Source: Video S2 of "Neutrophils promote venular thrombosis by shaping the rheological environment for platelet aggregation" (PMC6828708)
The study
The authors use in vivo fluorescence microscopy of the exposed cremaster muscle of anaesthetised mice, together with microfluidic devices and flow simulations, to study how blood clots form in small vessels and whether inflammation and neutrophils matter. Clotting is triggered by photochemical injury: FITC-dextran is injected into the blood and the vessels are continuously illuminated at 488 nm.

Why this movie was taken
It shows the unstimulated condition (no LPS-induced inflammation) in a wild-type mouse; a separate movie shows inflamed tissue. Platelets are labelled with a fluorescent antibody derivative against GPIbβ (X-649, DyLight 649) and appear white on a dark background. It is a single greyscale panel; printed labels mark a venule, capillaries on the left and a capillary on the right. The injuring light covers the whole field. The printed clock, read as h:min:s, runs from 00:00:02 to 00:06:53. No scale bar is visible in the frames seen; venules analysed in the study were 30–50 µm wide.

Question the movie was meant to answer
Where and when do platelets accumulate in these vessels during photochemical injury, and how does their distribution change over time?

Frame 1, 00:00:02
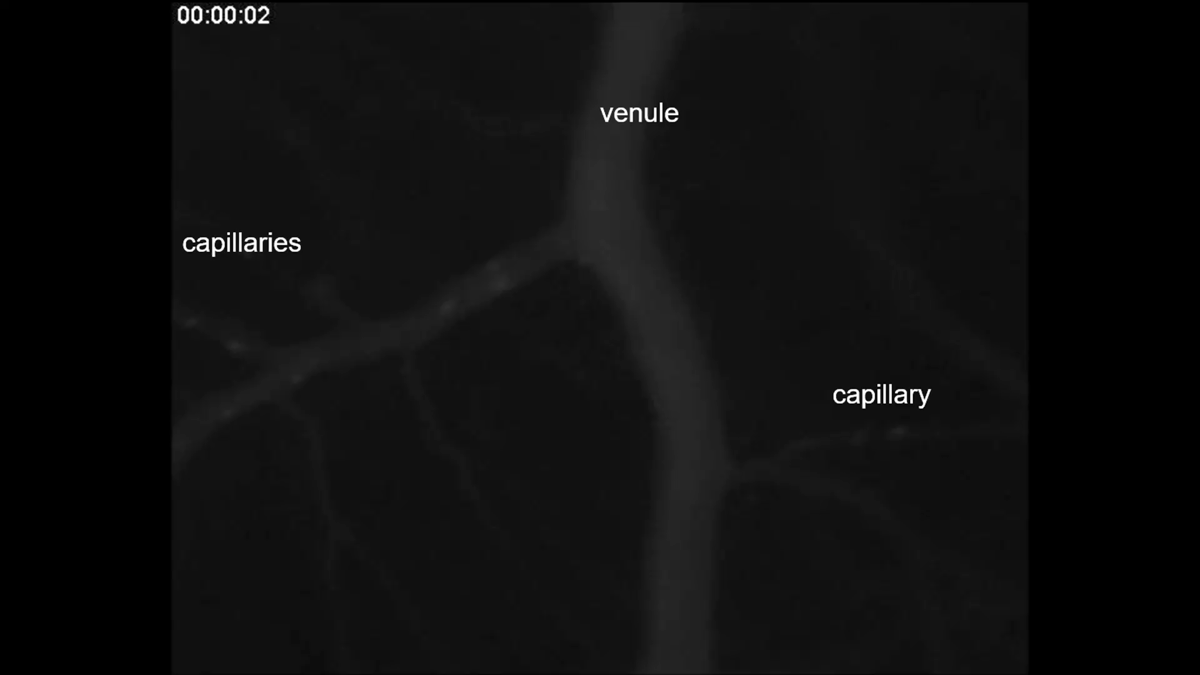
This is the microcirculation of a living, uninflamed cremaster muscle: capillaries and a small side branch feed a larger collecting venule. Platelets normally travel through these vessels without sticking, because healthy endothelium releases nitric oxide and prostacyclin and keeps adhesive ligands hidden. Excited FITC-dextran generates reactive oxygen species beside the vessel wall. In other studies, such injury makes endothelium release or expose von Willebrand factor, which captures platelets through GPIb before integrins stabilise the aggregate. Because dye and light reach the whole field, the experiment asks which vessels hold platelets first, given their different diameters, flow and shear. The X-649 antibody binds GPIbβ on resting and activated platelets alike, so its signal reports where platelets are and how densely they gather, not whether they are activated.

At 2 s the vessels appear open, with no visible thrombus. The venule lumen carries a smooth, faint signal along its length, as expected if platelets stream too fast to be resolved, perhaps with some unbound antibody in plasma. Discrete bright spots in the side branch and the capillaries on both sides are probably single platelets or small clusters. One frame cannot tell whether they are passing slowly, rolling or already attached, so this is effectively the baseline.

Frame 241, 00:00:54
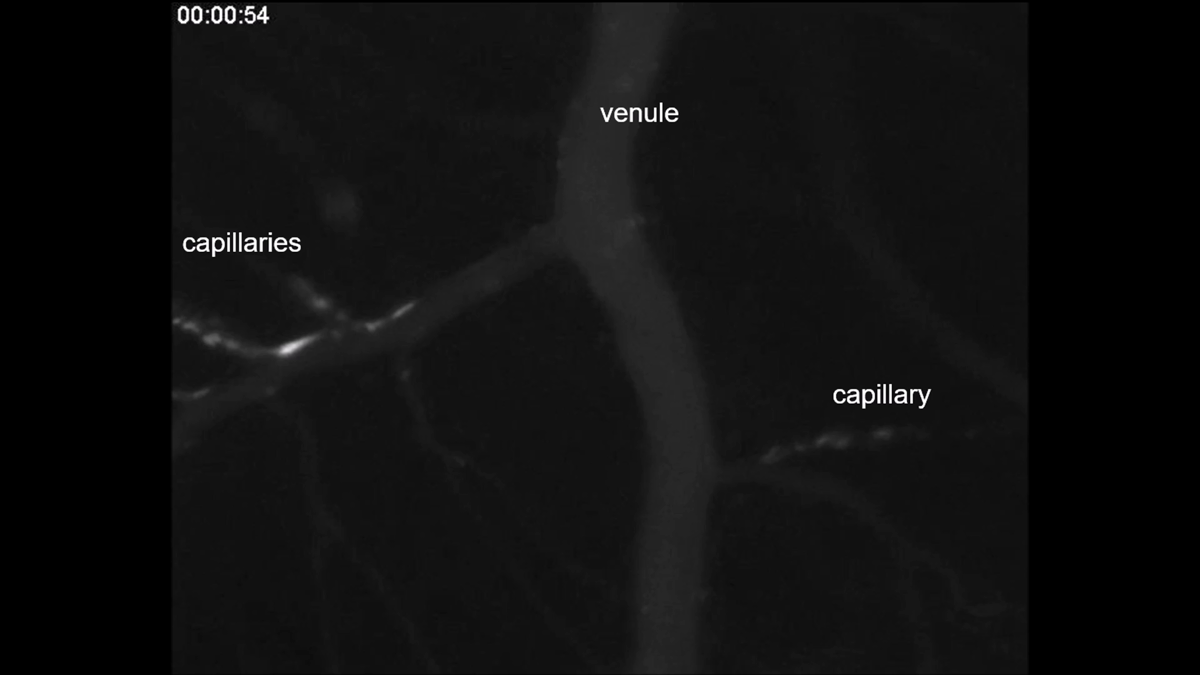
Platelets are being held first in the capillaries, within about 15 s of injury, while the venule stays almost clear. Single spots at baseline become beaded rows in the capillaries on both sides, persisting long enough to indicate adhesion or trapping rather than passage. The venule keeps its even signal, with only tiny, passing deposits on its wall.

Where the left capillaries open into the side branch, platelets form bright strands hugging the near wall and tapering toward the venule. This suggests that flow is drawing capillary-derived platelets downstream as tethered strings or small emboli. Upstream vessels are already shedding: a dense mass enters the far end of the branch vessel at about 0:45 and creeps until 0:48. By 0:49 probably the same mass, now rounded, is midway along the branch; it lodges at the venule mouth at 0:50–0:52 and is gone by 0:53. Such creep, sudden travel and brief capture imply that adhesive bonds repeatedly form and fail.

Capillaries probably lead because their small bore keeps every platelet close to injured endothelium, and high wall shear could favour GPIb–von Willebrand factor capture. Slowed flow could also trap platelets passively; these frames cannot separate the two, nor show whether any capillary is blocked.

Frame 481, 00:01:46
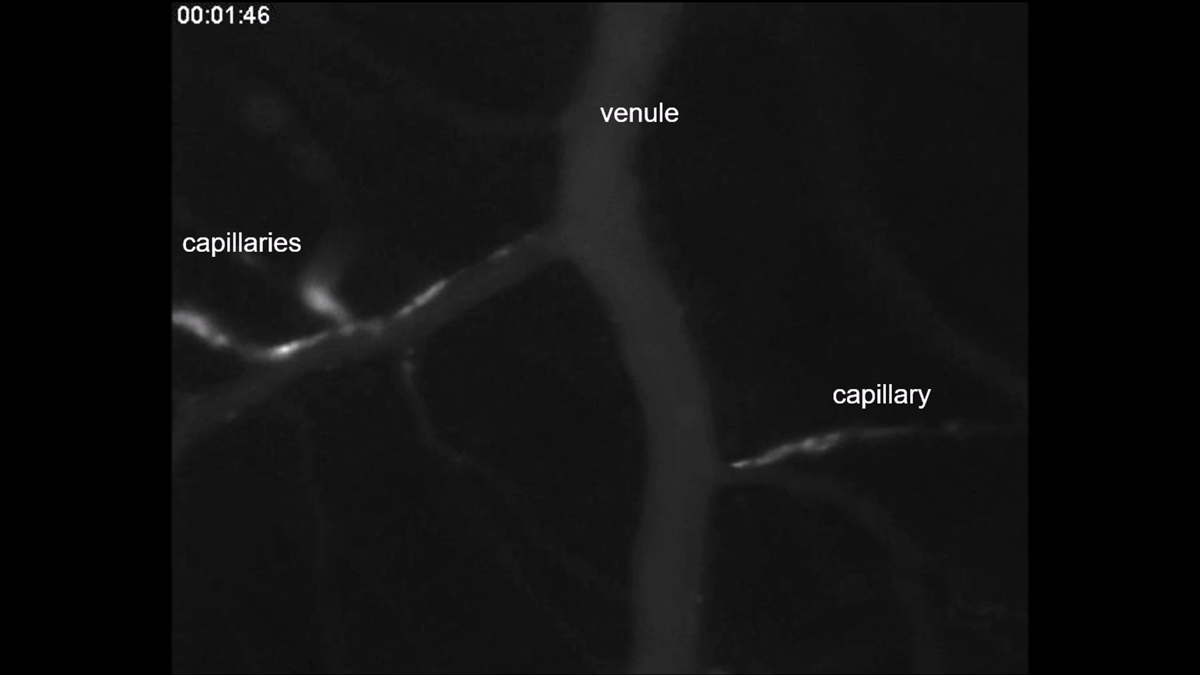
Platelets are packing into denser capillary aggregates, and these repeatedly feed platelets into the draining vessels. In the right capillary, the beaded row has condensed into a nearly continuous cord whose tapered tip now reaches the venule mouth. On the left, a platelet-rich mass creeps down a capillary over tens of seconds until it meets the aggregate near the side branch. Either local flow is slow or adhesive bonds are making the mass slip along the wall, so high shear alone is a weaker explanation here, and complete blockage is not shown.

Along the branch wall, a strand thickens, condenses into a clump that shifts toward the venule and is gone within about 10 s; another strand then forms. This looks like repeated tethering and embolisation, probably because the platelet contacts are still weak. Small specks on the venule wall come and go without building a thrombus. Several capillaries on the branch's opposite side hold few platelets, so the response varies even among small vessels.

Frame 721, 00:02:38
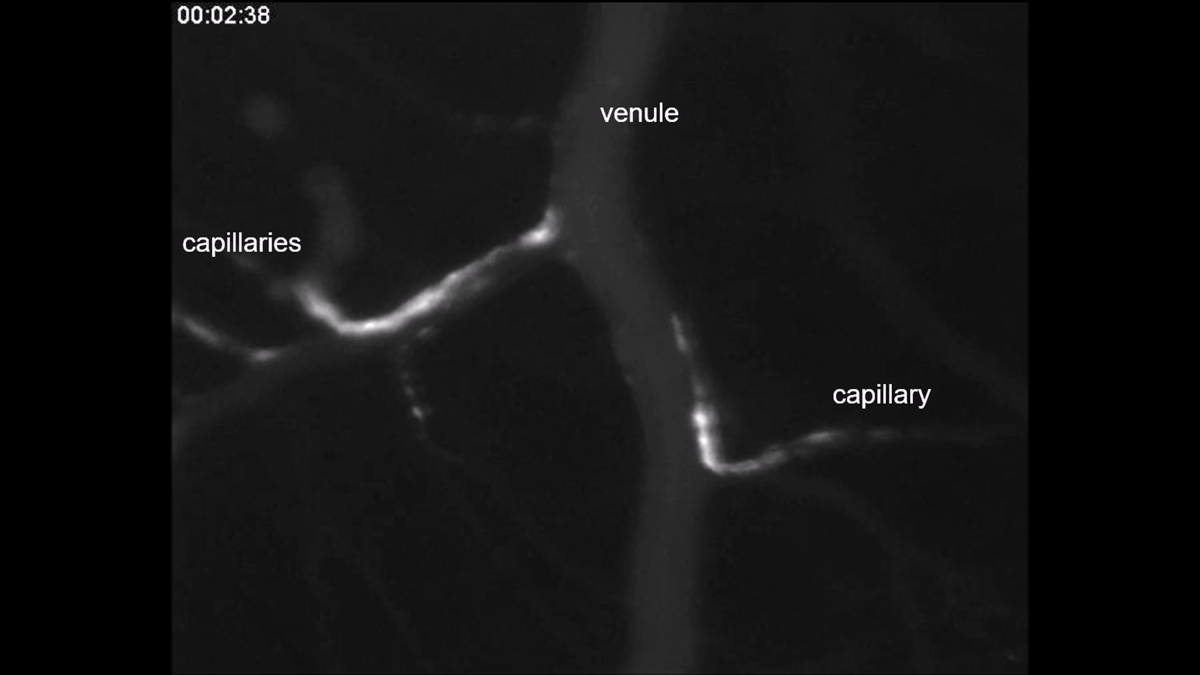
Platelet aggregates rooted in the capillaries are now spilling into the venule, so its first large deposits come from upstream rather than starting on its own wall. By 2:03 the cord in the right capillary turns the corner at its mouth, and over the next 35 s it lengthens along the adjacent venule wall toward the level of the side branch. The left strand thickens and by 2:31 briefly bends into the venule the same way, so both probably trail downstream in venular flow. Laminar flow would keep capillary outflow near that wall; whether the strands bind endothelium there is unclear.

Sliding supplies part of the left strand's growth: from 2:12 to 2:38 a dense segment moves along the branch toward the venule by roughly one venule width, while the end at the capillary junction stays filled. New platelets must therefore keep arriving behind it.

Bonds still fail. At 2:13–2:15 the tip of the left strand passes into the venule, condenses into a clump on the wall by 2:20, creeps downstream at about one venule width per 10 s and is gone by 2:28. The far-left capillary loses most of its platelets between 2:13 and 2:17, then partly refills. A capillary opposite, sparse before, now holds beaded platelets, so small-vessel capture is spreading.

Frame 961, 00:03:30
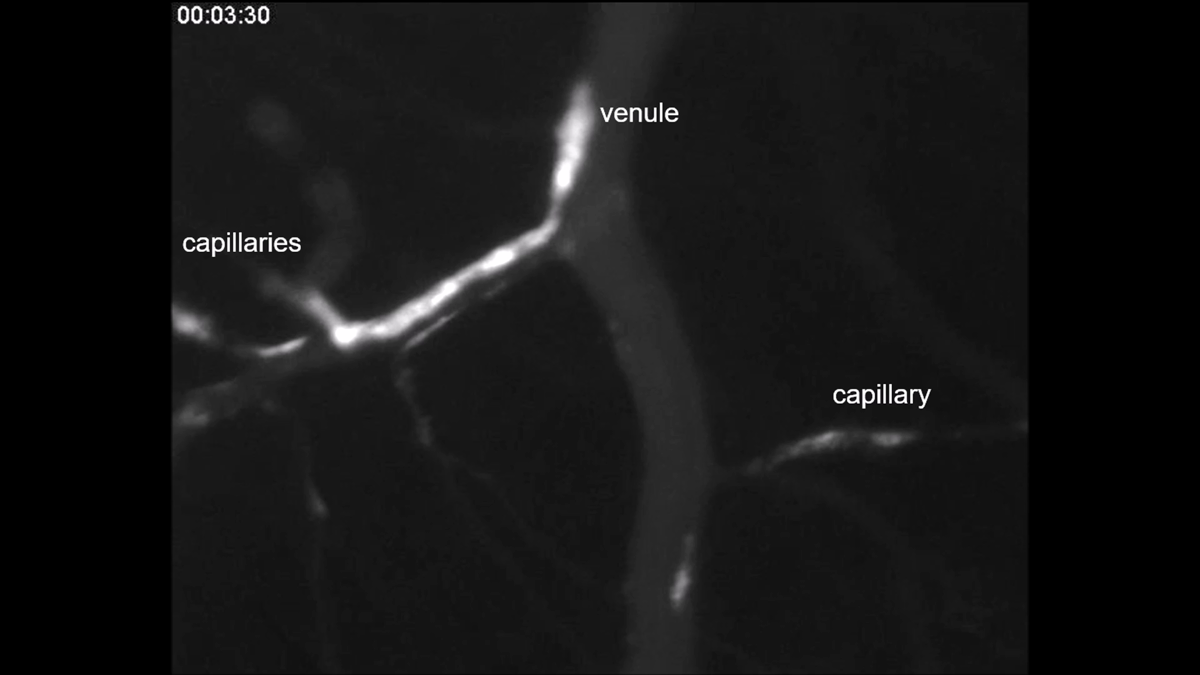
The capillary-rooted thrombi behave like tethered streamers: they extend into the venule until a bond fails. The right cord loses only its thin leading tip at about 2:39 and 2:47, while its dense part keeps extending to about two venule widths by 3:13. Its root then gives way. Between 3:15 and 3:16 the trailing end leaves the capillary mouth and draws up behind a downstream tip that barely moves, so the cord roughly halves in length. By 3:17 the whole mass is gone. This probably means that the anchorage in the capillary failed first, while a weak hold on the venule wall, or the mass's own cohesion, briefly outlasted it. Platelets deeper in that capillary remain and look denser by 3:30, probably seeding another cord.

The left strand survives: its leading clump enters the venule by 2:51, stays connected, and the tail grows longer and thicker. Sliding from the branch continues, with recruitment probably filling in behind. A thin second strand along the opposite branch wall appears to continue from the capillary joining there, consistent with laminar streams staying separate.

Upstream of the right capillary, a small venular aggregate appears by 2:52 and edges slowly downstream. It may be loosely bound venular platelets or outflow from an unseen capillary.

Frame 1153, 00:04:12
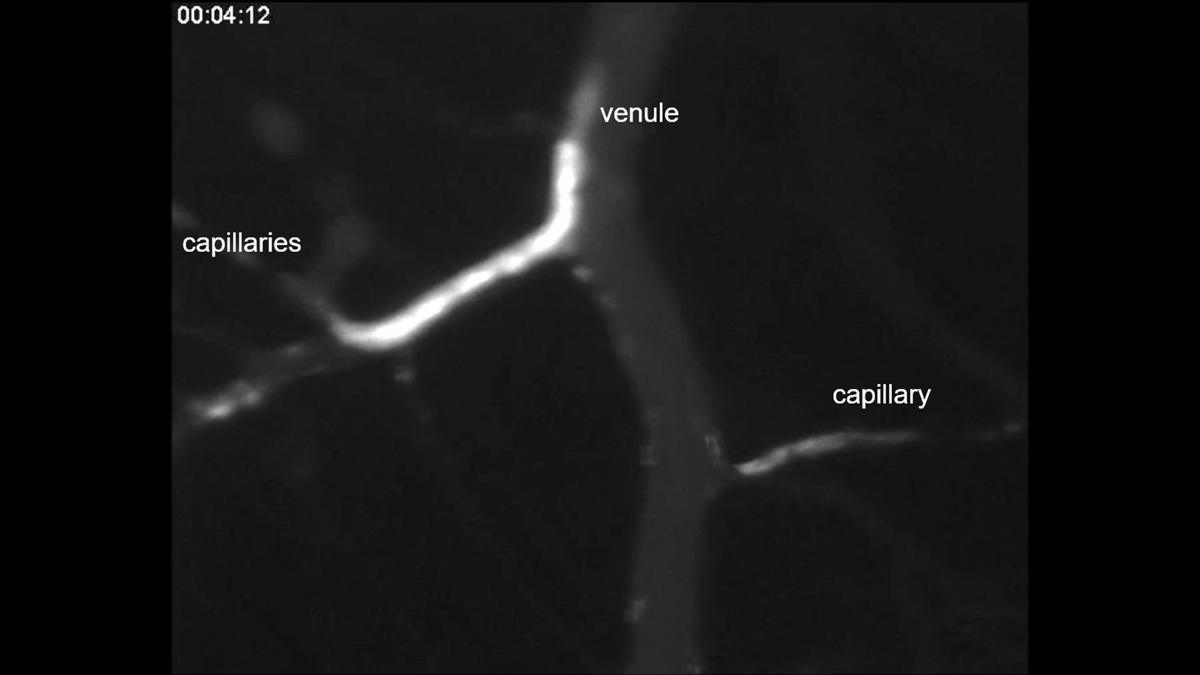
The left thrombus repeatedly stretches, sheds and regrows. Its venular clump creeps downstream at roughly one venule width per 7 s while the neck behind it thins, and by 3:48 the clump is gone, leaving a stub at the branch mouth. Such slow travel suggests that the clump was held back by a yielding tether, since a free embolus would leave at blood speed. A second, smaller clump pulls away on a thinning neck at 4:01–4:03 and is gone by 4:04.

The stub still thickens into a venular cord by 4:12. Its dense upstream end moves from the capillary junction into the branch and the capillary behind it dims, so sliding probably supplies part of this growth, alongside new recruitment. The beaded branch cord becomes more even, consistent with packing, though GPIbβ signal cannot show contraction or fibrin.

The right capillary also sheds: a dense segment slides to its mouth by 3:41 and is lost within about a second. Platelets left behind then rebuild a cord, and thin threads that reach the venule at 4:04 and 4:09 are each lost quickly, supporting the reseeding idea. The small upstream venular aggregate creeps downstream and disappears by about 3:47. More specks dot the venule wall, but none has grown into a thrombus.

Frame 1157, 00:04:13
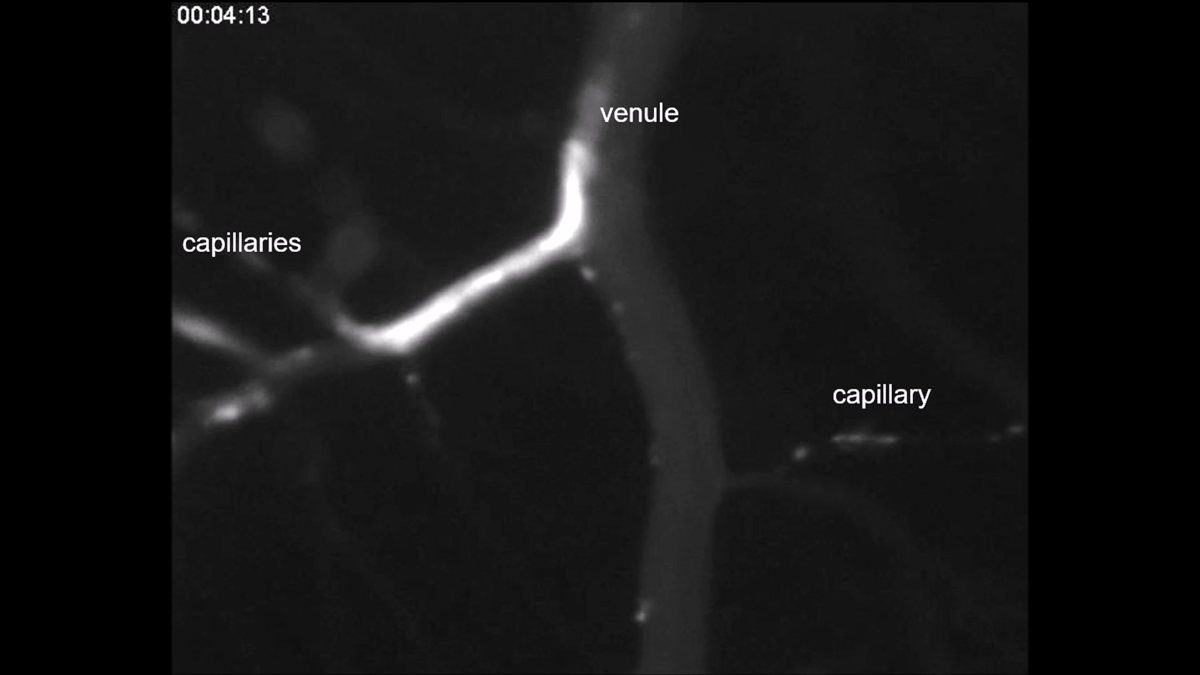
The right capillary sheds most of its rebuilt thrombus within about a second. The continuous cord that reached the venule mouth is replaced by one bead near the mouth and a thin broken row deeper in, and no fragment is caught in the venule. Sudden loss fits rupture or detachment, with the embolus carried off at blood speed, unlike the slow creep of tethered clumps. The remaining platelets probably sit on firmer wall bonds and could seed the next cord. The small cluster on the venule wall at that mouth is gone too.

The left thrombus stays anchored through the branch and along the venule wall, its tip essentially unmoved relative to the vessel, so the two capillary systems shed independently. Upstream, a far-left capillary that looked nearly empty now holds an elongated platelet mass, either a passing embolus or a new deposit. The printed clock advances only one second, so these changes are truly fast, but the field shifts and sharpens slightly, which makes small changes in thrombus density unreliable here.

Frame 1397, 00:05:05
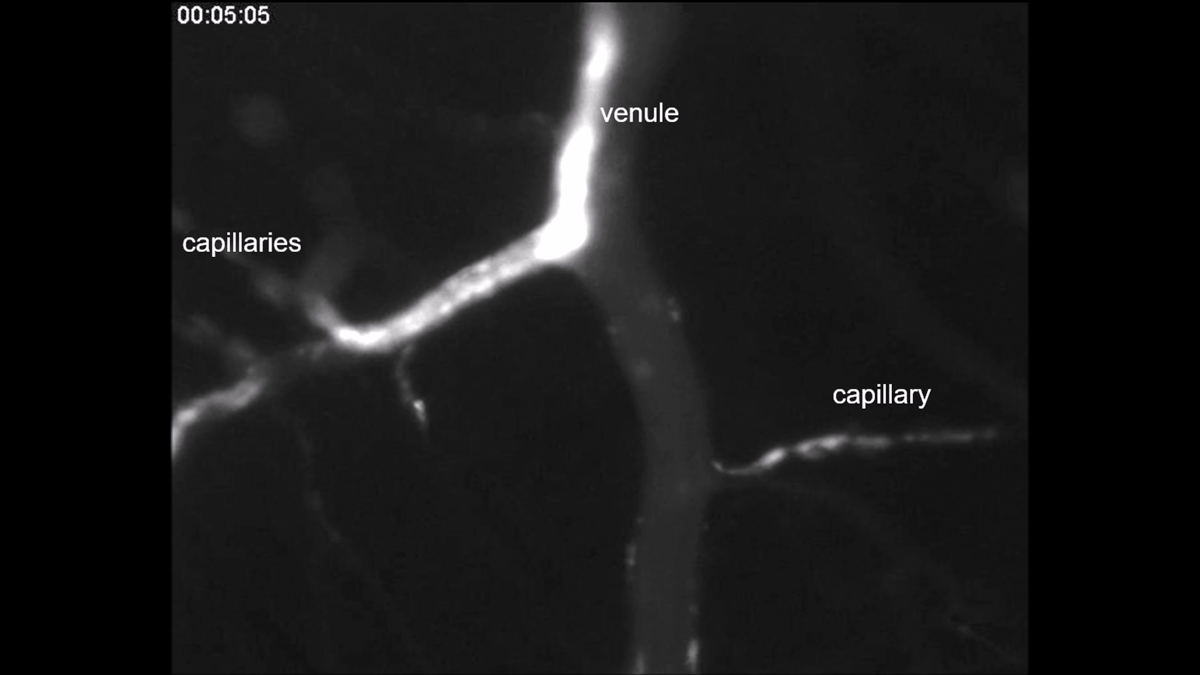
The left thrombus now grows faster than it loses platelets. Its root and dense venular part hold for about 50 s while the cord thickens and lengthens past the field of view. Its distal end still yields: at 4:21–4:26 a clump stretches away downstream and leaves, and a dimmer tail remains to be extended. The densest part packs around the branch mouth, and the branch cord broadens until it fills much of the lumen. Firmer integrin bonds or fibrin could be strengthening it, but GPIbβ reports neither. A narrower, dimmer neck in the venular cord may be its next weak point.

The right capillary completes another cycle. Its broken row condenses into a continuous cord by 4:47, enters the venule by 4:52 and stretches along the wall until about 4:57. This venular part pinches off by 4:59 and is gone at 5:00, and a thin curved tip again reaches the venule mouth by 5:05. This supports the reseeding idea.

The far-left mass vanishes within about a second of appearing, favouring a passing embolus. A small capillary below the branch now retains platelets. The venule gains scattered wall specks and, near the right mouth, a dim out-of-focus spot that stays from about 4:30 until about 5:04, probably platelets on its upper or lower wall. Its remaining lumen looks open.

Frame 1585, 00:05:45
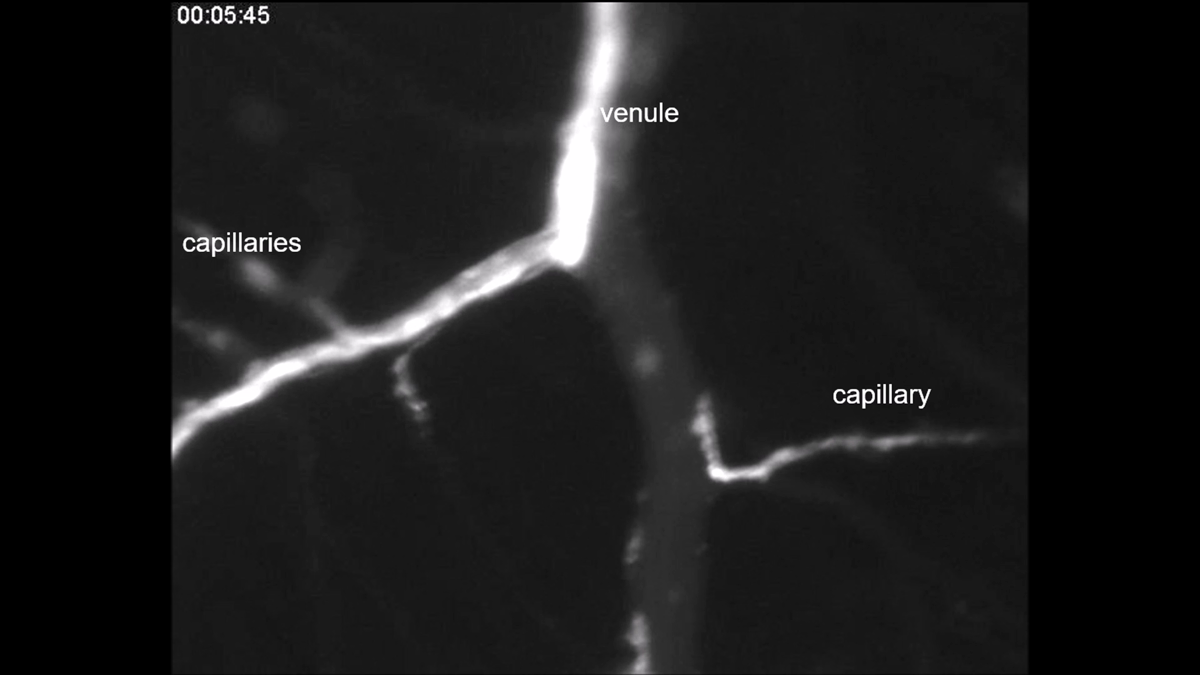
Two platelet thrombi on the left have joined, so one continuous cord now runs from the far-left vessel through the branch into the venule. The far-left mass thickens and slides toward the gap at roughly one venule width per 20 s, a thin strand spans it by 5:25, and the join is solid by 5:45. Platelets therefore arrive partly by sliding and lodge against the branch thrombus, probably while new ones are recruited. The branch cord becomes narrower and smoother, and the capillary root that anchored it dims, which suggests stretching or sliding, though platelet contraction could also narrow it. The dim venular neck I flagged as a weak point has filled in rather than broken.

The right capillary completes another fast cycle: its clump turns into the venule by 5:12, hangs on a thin tether at 5:18 and is gone by 5:19. The surviving cord then regrows along the venule wall by 5:45.

Upstream, clusters on one venule wall enlarge, with repeated small losses, while those opposite disappear by 5:31. Any direct venular adhesion therefore remains small and unstable.

